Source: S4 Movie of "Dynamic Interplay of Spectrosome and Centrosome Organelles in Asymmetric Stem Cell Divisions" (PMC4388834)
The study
The authors use live imaging and organelle tracking in Drosophila testes to follow centrosomes and the spectrosome (a spherical cytoskeletal organelle) in male germline stem cells (GSCs), which surround the hub cells of the niche. They compare controls with flies lacking centrosomes (DSas4 mutant) or the spectrosome (hts mutant).

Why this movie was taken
It is the control (hts-mut/+) for the matching hts mutant movie (S5). One greyscale panel. The caption does not name the marker; the methods say centrosomes were seen with Sas-6-mCherry, so the small bright dots are probably centrosomes. z-stacks were overlaid and contrast enhanced. On the first frame, * marks the hub cells, the yellow dashed line the GSC outline, the orange arrowhead the centrosome called apical (hub side) and the blue one the basal centrosome. The last frame is stamped 58 min; the first shows no clock. The interval for this movie is not given (methods: 1 to 2 min, or 8 min for long recordings). Some frames are repeats. No scale bar is visible.

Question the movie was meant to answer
How do the two centrosomes of a control GSC move, if at all, and where do they lie relative to the hub over time?

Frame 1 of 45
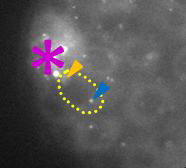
At the tip of the testis, a germline stem cell (GSC) sits against the hub, the cluster of somatic cells that forms its niche. In other work, hub cells supply short-range signals such as Upd and hold GSCs through E-cadherin junctions. A GSC normally divides perpendicular to this contact, so one daughter stays a stem cell and the other is displaced and differentiates. The orientation is prepared in interphase: after duplication, the mother centrosome usually stays near the hub-side cortex on astral microtubules while the daughter centrosome moves to the far side. The spectrosome, which needs the adducin-like protein Hts, is not identifiable here, but this hts/+ control should still have one. The movie tests how steady the two centrosomes are when it is present.

The outlined GSC has already separated its centrosomes. The basal one, probably labelled by Sas-6-mCherry, is a distinct dot near the end away from the hub; the apical one is marked at the hub-facing edge, largely hidden by its arrowhead. The darker area between them is probably the nucleus, which would fit interphase, likely G2, though no DNA or spindle marker confirms this. Dots outside the outline probably belong to neighbouring germ or somatic cells. The much larger bright bodies at the hub are of uncertain identity.

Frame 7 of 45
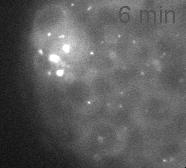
The GSC holds its basal centrosome at the end away from the hub over the first 6 min (the clock shows 2 min sampling), with only slight shifts relative to the bright bodies at the hub. The dot is sharp at 0 min, blurs at 2 min, is barely detectable at 4 min and returns near its original place by 6 min. Its Sas-6 is unlikely to have been lost and reloaded that fast, so it probably left and re-entered the sharply focused depth. Small cortical excursions cannot be excluded.

The apical centrosome is not resolved as a separate dot with its arrowhead gone; only haze and faint specks lie at the hub-facing edge. Its steadiness, and hence the apical–basal axis, cannot yet be judged.

A dot in the neighbour below appears to shift farther from the hub, hinting at greater mobility there if it is one centrosome throughout. Nothing indicates that the tracked GSC has begun mitosis.

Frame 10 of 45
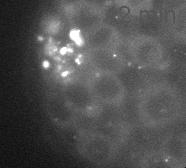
The GSC keeps its probable basal centrosome across the dark, probably nuclear area from the hub, and the dot settles slightly farther out. Most of this small step comes between 6 and 8 min, when the dot is sharp. At 10 and 12 min it blurs into the bright cytoplasm beside the nucleus but stays in about the same place. Microtubule-dependent repositioning or a change in cell shape could explain the step. Sharper dots farther along the hub belong to other cells and do not show this centrosome travelling outward.

The bright hub pattern changes wholesale at 12 min, which fits a shift in imaging depth better than remodelling of the niche. The GSC's dark area persists across the change, so this is still the same cell.

A rounded, defocused spot sits at the hub-facing edge at 8–10 min, where the apical centrosome was marked. It may be that centrosome, but the hub bodies are too close for a firm assignment, so its anchoring remains untested. The dot in the cell farther from the hub shifts slightly and blurs. I see no sign of division in the GSC.

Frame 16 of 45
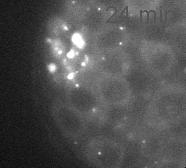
The outlined GSC now shows both probable centrosomes, one at the niche and one across the cell, and holds this axis. From 14 to 24 min a small dot keeps its place beside the lowest hub body, where the apical centrosome was first marked. The basal dot stays on the far side of the same dark, probably nuclear area. The projected spacing stays within about 12% of its mean. This is the expected interphase arrangement: one centrosome tethered near the hub-side cortex, probably by astral microtubules, the other kept basal. In other work the apical centrosome most often sits against a small Bazooka patch at the hub contact in late G2 (PMC4391501), but no such marker is present here.

The basal dot is faint at 14 and 22 min and returns to its place each time, so it probably left the sharp depth briefly. Two sharp dots at 18 and 24 min, farther from this cell, belong to other germ cells and say nothing about its centrosomes separating.

The main hub bodies keep their arrangement apart from slow drift, arguing against niche remodelling. The dark nuclear area persists, so the GSC has not visibly entered division.

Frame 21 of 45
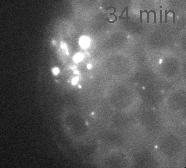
The GSC probably enters mitosis between 32 and 34 min. Its dark nuclear area persists through 32 min, about 20% dimmer than the surrounding germ cells, then at 34 min rises level with them. Neighbouring nuclei stay dark in the same image, so a focus or contrast change is unlikely. Nuclear envelope breakdown would do this by letting diffuse cytoplasmic fluorescence into the nuclear space, although no DNA or envelope marker confirms it.

The cell reaches this point with its axis already set. The apical centrosome stays beside the lowest hub body throughout, moving mostly with the hub. The basal one is faint at 26–28 min, then sharp near its old position at 30–34 min, and the spacing barely changes. A centrosome on each side of the nucleus, aligned with the niche, would become the two spindle poles.

A second dot near the basal centrosome at 30–34 min lies at the edge of an adjacent cell's nucleus and is probably that cell's own centrosome. Another germ cell farther round the hub shows the same arrangement at 28 min, with sharp dots on opposite sides of its nucleus. Hub bodies change outline but keep their arrangement.

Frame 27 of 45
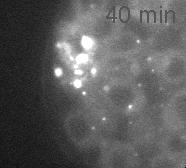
The GSC, probably now in early mitosis, keeps one centrosome at the niche while the other swings within the basal region, without approaching the hub. The outline redrawn at 34 min marks the same cell as at the start. Its nuclear area does not return, which supports lasting envelope breakdown rather than a brief focus change.

From 34 to 40 min the apical centrosome stays beside the lowest hub body, moving mostly with the hub despite a slightly wider gap by 40 min. The basal centrosome drifts sideways, turning the axis by roughly 10°, while the spacing grows by less than a tenth. A spindle held at the hub side and rocking at its basal pole could do this, although tissue rotation or cell-shape change could contribute. The steady spacing fits a spindle that is assembling or waiting in metaphase and has not begun to elongate.

In the cell beside it along the hub, two probable centrosomes lie across a dark nucleus that is still intact. The hub-side one sharpens from a defocused ring to a blurred spot, so this is a focus change rather than centrosome assembly.

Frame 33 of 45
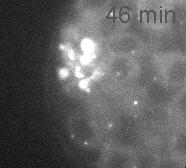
The GSC keeps its spindle axis on the niche, and the poles probably begin to move apart between 44 and 46 min. The outline redrawn at 40 min confirms both centrosome assignments. The apical centrosome holds a small gap from the lowest hub body through 44 min, then almost touches it by 46 min, so the widening I noted at 40 min was not lasting detachment. The spacing hardly changes from 40 to 44 min, then grows by about a fifth in 2 min. This fits the start of anaphase spindle elongation, with the outer pole moving away from the hub while the inner one stays close. Cell stretching or tilt could contribute, although the bright centrosome in the adjacent cell moves much less.

That adjacent cell probably enters mitosis too. Its dark nucleus, clear at 40 min, is gone at 42 min and stays gone, while other nuclei remain dark.

A thin strand links two hub bodies at 42–44 min and is still partly visible at 46 min; its identity is unknown. Small dots nearby come and go, probably with depth. No cleavage furrow can be seen in the GSC.

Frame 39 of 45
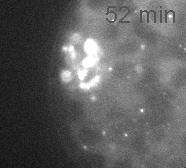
The GSC probably completes anaphase along the niche axis, sending its basal centrosome farther from the hub. The outline redrawn at 46 min is longer and narrower. The spacing of the two centrosomes reaches about one and a half times its 44 min value by 50 min, then levels off. Until 50 min nearly all of this comes from the basal pole, while the apical pole stays at the hub. That is what an elongating spindle would do if astral microtubules held its inner pole at the hub-side cortex; the spindle itself is not labelled.

The apical centrosome blurs into the lowest hub body at 48 min, then lies clearly separate at 50 min and farther out at 52 min. Its hold on the hub may loosen as division ends, although its blur means depth or a change in the hub body could contribute. The basal centrosome is blurred at 48 min and faint at 50 min, then sharp close by at 52 min. A second dot at 52 min lies nearer the neighbouring cell and fits the track less well.

In another germ cell farther round the hub, centrosomes flank a dark nucleus, clearest at 50 min, again fitting interphase. The strand between hub bodies becomes a thick, bright arc by 52 min, of unknown identity.

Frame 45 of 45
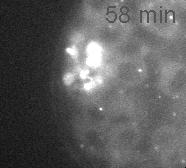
The GSC has probably just divided, and the stem cell's centrosomes now begin to separate again. The redrawn outline at 52 min has two joined lobes, one at the niche and one displaced, each with one centrosome. It fits a stem cell and its daughter near the end of division and places the daughter away from the hub, as expected for an oriented asymmetric division. No cleavage furrow or spindle is visible.

On the hub side, the blurred dot resolves into two at 54 min. The fainter one stays by the hub; the brighter moves away progressively at 56 and 58 min, about doubling its distance from the hub while the hub hardly drifts. This could be an already duplicated centrosome separating early, with one member retained by astral microtubules and the other migrating basally. Such speed is plausible, because in other work GSCs enter S phase before cytokinesis and have an extremely short G1 (PMC4391501). The fainter dot is lost by 58 min, so niche retention is unproven, and a dot entering from another depth remains possible. The daughter's centrosome is still faintly visible at 54 min, then cannot be followed.

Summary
A male GSC prepares its division axis before mitosis. In other work, the mother centrosome stays near the hub while the daughter centrosome moves to the opposite side, so division places one daughter outside the niche (PMC7881172). The outlined control GSC can be followed from start to finish. At 0 min it already has a separated, probably Sas-6-labelled pair on either side of a dark, probably nuclear area. Its basal centrosome stays opposite the hub, and the apical one is clear beside the lowest hub body from about 14–16 min.

Between 32 and 34 min the dark nuclear area disappears while neighbouring nuclei stay dark, so the nuclear envelope has probably broken down. The basal centrosome then swings sideways until about 40 min, with little change in spacing. From 44 to 50 min the pair spreads about one and a half fold, probably as the spindle elongates, and the two-lobed outline at 52 min suggests division. From 54 to 58 min a bright dot leaves the hub side, probably a centrosome separating from its sister.

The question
The movie largely answers the question for one control GSC. The apical centrosome stays beside the hub while it can be resolved, from about 14–16 to 50 min (frames 11–38), with only small changes in gap. The basal one stays on the far side throughout: it is nearly fixed in interphase, swings after the probable envelope breakdown, and moves outward from 44 to 50 min (frames 32–38). Thus neither centrosome crosses the cell before mitosis, and the axis set in interphase is the one used for division. Afterwards, a hub-side centrosome appears to migrate basally (54–58 min, up to frame 45), while its fainter partner is lost by 58 min, so retention at the niche is unproven. The apical centrosome is not resolved during the first 6 min. Focus changes, 2 min sampling, projected depth and the absence of membrane, DNA or spindle markers limit the tracks.

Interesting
1. The two dots resolved at 54 min differ in brightness, and the brighter one departs. They could carry different amounts of Sas-6 or lie at different depths. If the brighter is the mother, it would contradict the usual inheritance pattern. Confidence is low; photoconvertible centriole labelling with full z-stacks would test it.

2. Hub bodies keep their overall arrangement but change outline, and a strand at 42–46 min becomes a thick arc by 52 min. They are much larger than centrosomes, so they could be lysosomes holding acid-resistant mCherry, autofluorescent material or protein aggregates. The shape change is moderately certain, their identity unknown. LysoTracker, a hub membrane marker and unlabelled testes would separate these options.

3. The basal centrosome barely moves within the cell before the nuclear area disappears, then swings sideways at 34–40 min while the apical one stays at the hub. This suggests that a young spindle rocks about a hub-side hold, rather than weak basal tethering in interphase. Confidence is moderate, because tissue rotation or cell-shape change could contribute. Three-dimensional tracking with membrane, DNA and microtubule markers, then mild microtubule depolymerisation, would test it.

